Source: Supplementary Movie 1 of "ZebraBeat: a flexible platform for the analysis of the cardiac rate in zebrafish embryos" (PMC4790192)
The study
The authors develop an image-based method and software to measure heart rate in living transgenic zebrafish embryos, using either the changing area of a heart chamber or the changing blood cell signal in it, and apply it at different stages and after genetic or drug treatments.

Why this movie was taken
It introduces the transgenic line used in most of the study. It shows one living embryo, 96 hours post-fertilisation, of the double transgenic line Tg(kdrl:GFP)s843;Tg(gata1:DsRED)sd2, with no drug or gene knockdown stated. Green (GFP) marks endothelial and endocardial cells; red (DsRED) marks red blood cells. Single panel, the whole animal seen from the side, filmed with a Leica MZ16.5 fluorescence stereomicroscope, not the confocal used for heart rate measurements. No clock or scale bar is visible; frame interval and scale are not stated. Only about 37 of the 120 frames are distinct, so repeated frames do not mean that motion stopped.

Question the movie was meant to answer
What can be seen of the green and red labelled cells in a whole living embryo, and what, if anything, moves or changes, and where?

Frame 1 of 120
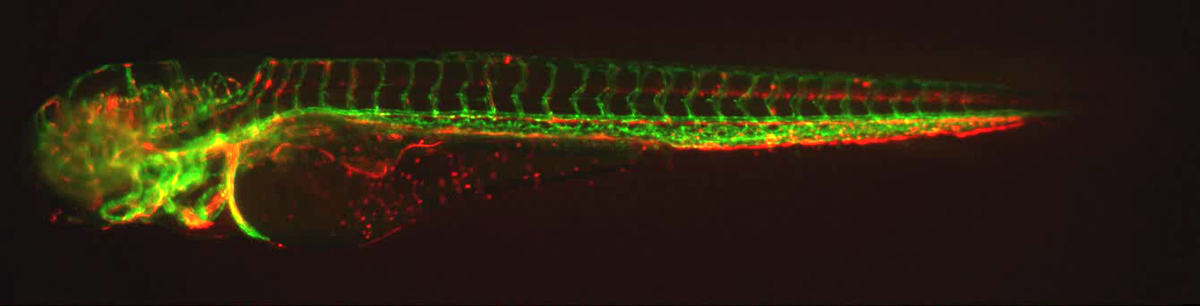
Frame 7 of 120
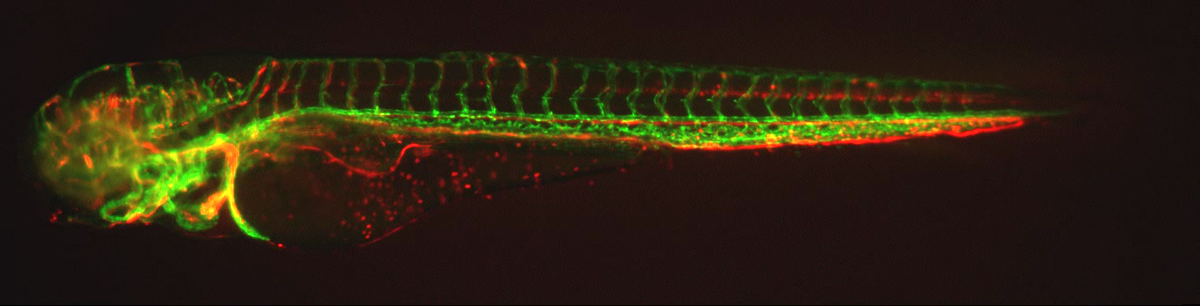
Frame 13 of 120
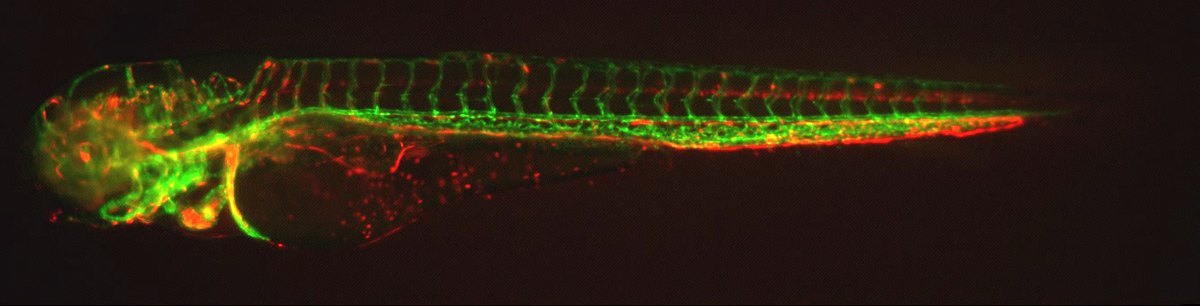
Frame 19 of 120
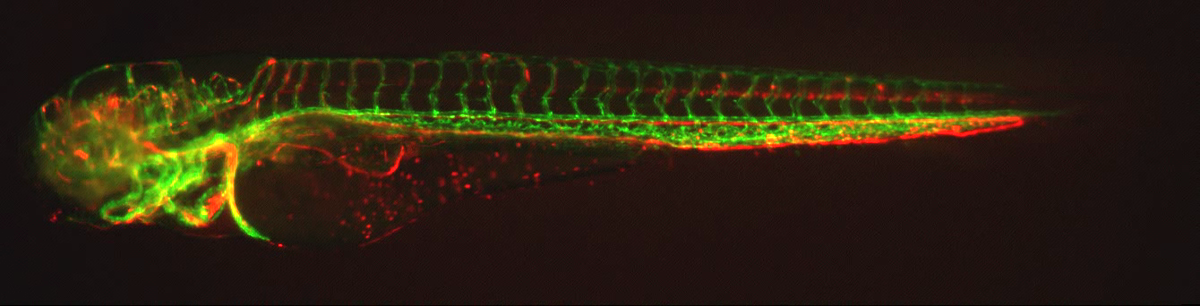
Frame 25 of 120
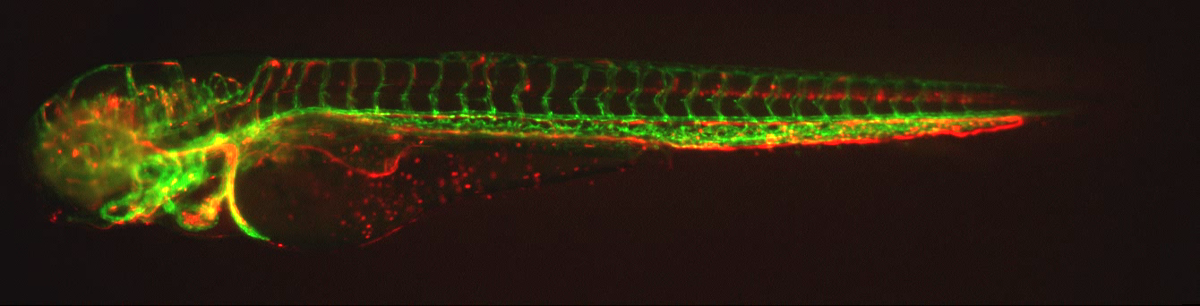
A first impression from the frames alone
The two markers follow different stroboscopic rhythms, so they were probably filmed as separate passes and not just slightly out of step. Seen: the blood in the heart returns to the same state every fifth distinct image (1, 31, 61, 91). The endocardium nearly repeats every third image: the ventricle is wide at 7, 25, 43, 61, 79, 97 and 115. One of the other endocardial series drifts from wide (13, 31) to small (49, 67, 85, 103). Inference: one heart sampled at one interval, with a constant delay between channels, should give both markers the same phase step per image. Different steps imply separate recordings, different frame intervals, or a different heart rate in each pass. A rate change from illumination or warming would be biologically relevant to a heart rate method. The slow endocardial drift could also be used to rebuild the beat in slow motion.

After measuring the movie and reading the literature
Blood and heart wall do not share one clock
In this one two-colour film of a living zebrafish, the red blood and the green heart wall step through the heartbeat at different rates, so the colours were probably filmed one after the other and overlaid, and they cannot be compared image by image.

What cannot be tested comes first: the original files and timestamps are not available, so how this film was taken is inferred. What is seen is that, in this one movie of one embryo, blood and heart wall do not share a heartbeat clock.

A heart has one rhythm. The endocardium marks the chamber walls and the red cells their contents, so in a true two-colour film they must go through the beat together, apart from a fixed lag. Here they do not. Of the 20 images, 20 have their nearest red match a multiple of five images away, while 19 have their nearest green match three images away. Fits to the heart give 0.400 beat per image for blood and 0.348 for endocardium; each explains most of its own channel (70% and 87%) and almost none of the other, and no shared frequency fits both. The colours slip by about one beat over the film. The overlay therefore shows a wide ventricle almost empty of red cells in frame 7 and a wide, full one in frame 43.

Movie 2, the confocal film of the same line and age, is the control. There blood and wall keep the same step in 32 of 32 thinned or delayed versions. When I sampled its green 8% more slowly, the steps parted by about 0.052 and the colours lost their correlation in 8 of 8 windows, as in Movie 1. A mismatch of sampling interval is thus sufficient, which does not prove that it happened.

The simplest account is two separate single-colour passes merged afterwards. The authors' nemo films B and C are single-colour recordings of what looks like one fish, but they gave no measurable rate. A steadily growing delay, or unequal resampling on export, would look the same, and the supplement says only 'dual color'.

The further idea, that light or warming changed the heart rate, has no positive evidence. With a beat of about 0.28-0.30 s (Figure 2), about 15 ms per image could suffice.

Each colour alone still shows a beat. Sorted by phase, the red ventricle-to-bulbus delay is 0.31 beat against 0.30 in Movie 2; atrium-to-ventricle agrees less well, 0.52 against 0.40. The bulbus rhythm is weak in Movie 1, and vessels outside the heart show none.

None of the figures viewed (1, 2, 5, 7) shows this movie, and the paper's heart rates come from the confocal, so they are untouched. Aliasing of the zebrafish heart and phase re-alignment are known. This is an acquisition artefact, useful only as a caution about this file.

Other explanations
(1) One pass with a constant delay between colours: came out against it in 32 of 32 control cases and in the shared-frequency fit; <2%. (2) One pass with a delay growing steadily by about 0.05 beat per image, or unequal resampling of the channels on export: fits the pixels equally well; cannot be tested without the files; about 15%. (3) Within the two-pass reading, different frame intervals (exposure or readout): sufficient in the Movie 2 simulation; at a 0.28-0.30 s beat (Figure 2) about 15 ms per image would do, if both intervals span the same whole number of beats; simplest, but unproven. (4) Within the two-pass reading, a real change in heart rate from light, warming or anaesthetic: not separable from (3), no positive evidence. (5) Wall and blood truly beating at different rates: physically excluded in one heart, and they agree in Movie 2. (6) Codec, repeated frames, crosstalk or drift: both channels update together, drift is <=0.1 px, neither heart signal follows the other's frequency.

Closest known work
Nearest: PMC7720908 (passages opened): temporal aliasing of the beating zebrafish heart under ordinary or strobed sampling makes apparent motion unreliable. Same principle; it does not concern two markers recorded on different time bases. PMC4263077 (passages opened): review of optical gating, aligning images from different heartbeats by cardiac phase, the standard cure; re-phasing this movie would be an instance of it. PMC4790192 (source, opened): same line and age, wall and blood agree on the confocal; Movie 1's mismatch is not mentioned. PMC8284633 (abstract only): wall motion and intracardiac blood flow imaged together with retrospective gating. What is left as new is only the fact about this one file: its two colours lack a common cardiac time base.

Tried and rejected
A shared frequency with up to three harmonics; a frequency drift within a pass: none in red, 0.0008 per image in green with little gain in fit; pulsation in head, arches, trunk and tail as a second clock: no heartbeat line; rates from the two nemo movies: below the shuffled limit; thresholded green ventricular area: poor, because brightness and size change oppositely; valve-spot tracking: weaker, it jumped once; comb-like teeth on the red atrium as a sign of interlacing: not regular enough.

